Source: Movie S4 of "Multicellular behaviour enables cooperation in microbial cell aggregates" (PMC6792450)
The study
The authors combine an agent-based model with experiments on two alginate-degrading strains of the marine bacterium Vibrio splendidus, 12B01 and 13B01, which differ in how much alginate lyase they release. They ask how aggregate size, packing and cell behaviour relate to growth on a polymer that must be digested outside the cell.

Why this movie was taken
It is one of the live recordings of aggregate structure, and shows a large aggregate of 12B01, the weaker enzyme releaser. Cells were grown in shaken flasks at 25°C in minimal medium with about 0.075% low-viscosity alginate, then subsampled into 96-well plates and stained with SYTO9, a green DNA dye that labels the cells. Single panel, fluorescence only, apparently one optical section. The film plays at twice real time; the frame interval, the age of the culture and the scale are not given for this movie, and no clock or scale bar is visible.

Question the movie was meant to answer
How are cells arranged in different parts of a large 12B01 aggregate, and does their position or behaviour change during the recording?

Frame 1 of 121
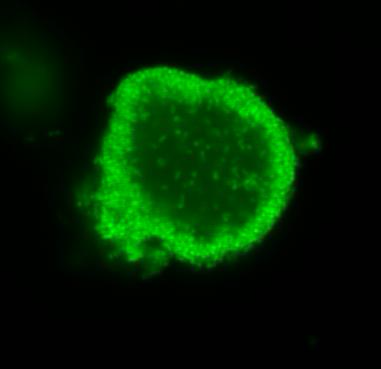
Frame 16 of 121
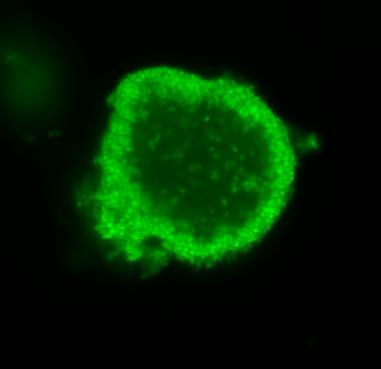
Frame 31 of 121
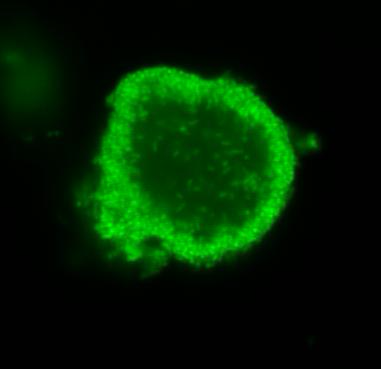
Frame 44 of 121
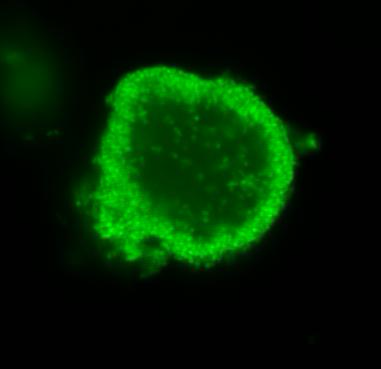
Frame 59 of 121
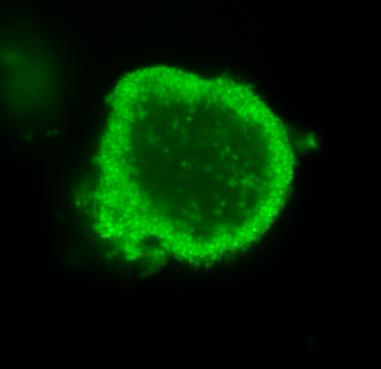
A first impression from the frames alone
A persistent cell-poor margin lines the thin wall, and the tethered cluster bridges it. Seen: pockets next to the inner wall just above and just below the cluster stay dark and rarely hold specks (for example frames 1, 16, 49, 52, 86, 90, 121), while free cells wander nearby in the core. Freely mixing cells would be expected to enter these pockets unless something keeps them out. Inference: a cell-free layer of matrix or swollen alginate may coat the wall, and the cluster may be a strand embedded in it. Chance and low contrast beside a bright wall are alternatives. The earlier notes described sparseness only at the lower thick flank.

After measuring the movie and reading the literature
Fewer moving cells beside the hollow aggregate's wall
In the one hollow bacterial ball filmed, moving cells become scarcer over roughly two cell-image widths before the wall, all the way round, but they still enter the supposedly empty pockets, and what causes the thinning was not tested.

The cause of this margin is untested: there is one hollow aggregate, no z-stack, no matrix stain and no beads.

The movie shows a bright, nearly immobile wall around a dim space in which single cells wander. The first reader proposed that pockets on either side of an attached cluster stay dark because a cell-free coat lines the wall.

Part of this holds. After drift correction, moving cells become scarcer towards the wall, from about 3.2 detections per 1000 pixels per frame in the core to 1.3 at 4-6 pixels and 0.6 at the edge. Artificial cells were found as well beside the wall as in the core, so glare is not the reason. The fall is a ramp about 13 pixels wide, roughly two cell images, whereas a strict empty layer would give a step. It occurs along all walls, so neither the thin wall nor the cluster is special.

The pockets are sparse but not empty. Broad boxes were as busy as the core, but strips 4-10 pixels from the wall held a moving cell in 30 and 24 of 121 frames, against averages of 50 and 35 for matching core patches. Seven and fifteen per cent of core patches were as quiet, so neither strip is striking alone. This corrects my earlier view that the pockets were ordinary.

The margin also contains stationary specks: about 20 persistent sites within 10 pixels, most within 4, where they may simply be bumps on the wall. Near-wall specks are re-found in place in the next frame in 144 of 474 cases, against 511 of 3011 in the core. With a brighter threshold the excess shrinks to 66 of 284 against 333 of 2118. Injected tracks show that wall texture does not create this, though detection bias adds a little. Most margin specks still move.

My best reading is a graded edge, where wall-held and slowed cells leave less room for free ones. The main rival, nearly as likely, is a broad optical section blending a slanting wall with the cavity; dimmer specks and a broad inner fade fit that. Finite cell size explains the first few pixels. A matrix coat is not supported, but a soft gel cannot be excluded.

No other movie has a cavity; the solid 12B01 aggregate shows a related quiet-to-moving edge. The source paper shows the hollow in Figure 3 without mapping cells inside it. In Pseudomonas an immobile, matrix-bound wall around swimmers is already described. Only the measured ramp in this one aggregate is left as new, and the most relevant later 12B01 paper could not be opened.

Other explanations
1. Optical or geometric edge effect as the main cause (about 35%). A 0.60 NA spinning disk with a 60 um pinhole implies a section some micrometres deep (inference); a slanting or ragged wall then leaves less lumen in the section. For: inner fade broader than outer (at 4 px about half left, against one third) and dimmer margin specks. Against: does not by itself predict the higher redetection. Needs a z-stack, which does not exist here.

2. Finite cell size. Contributes to the first 2-5 px; alone it predicts a plateau by 6-8 px.

3. Cell-free matrix or alginate coat with an embedded strand (about 10%). Against: a ramp, not a step; wall-side strips entered in 30 and 24 of 121 frames; 1.95 in the 0-4 px band below the cluster; density beside the cluster's free part 2.9-3.7 against 3.8. For: both wall-side strips are sparser than adjacent core, and the 0-4 px band above the cluster had no detections in the first two thirds. A soft, penetrable gel is untested.

4. Contrast loss or chance for the whole ramp (about 3%); injections and bootstrap argue against it. Chance remains possible for each pocket taken alone.

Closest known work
Nearest opened: PMC2654510 (P. aeruginosa Psl matrix; passages): immobile, matrix-enmeshed wall around a matrix-free cavity with swimming cells, with dead cells and eDNA surrounding the swimmers. Same: static wall, motile interior. Left as new: only the measured ramp of moving cells against wall distance, in one free-floating aggregate of another species.

PMC6792450 (source, opened): same movie; hollow and mixing reported, no occupancy map found.

PMC11898600 (passages): EPS-rich, cell-poor outer periphery; differs, as that is the outside edge.

PMC13367819 (passages): beads encountering 12B01 groups; no cavity margin in the passages read.

PMC9496226 (Schwartzman 2022, 12B01 aggregate life cycles; title from a reference list): likely the most relevant, could not be opened. Novelty is limited by this gap.

PMC11493405, PMC10746223: search abstracts only.

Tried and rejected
Withdrawn: my first conclusion that the pockets are as busy as the core. It rested on boxes reaching about 20 px from the wall; strips beside the wall are sparser.

Rejected: contrast loss; a feature unique to the thin wall; a sharp empty layer; redetection excess produced by wall texture (fast-track control 0-2%); raw detections produced by a smooth wall edge (zero false detections).

First map used a contour that cut into the lumen, replaced in a check. Near-wall counts are small and vary: above the cluster at 4-10 px, thirds 1.79, 1.32, 0.47; below, 2.92, 0.76, 1.39.

Cannot be run here: z-stack, matrix stain, beads, a second hollow aggregate.

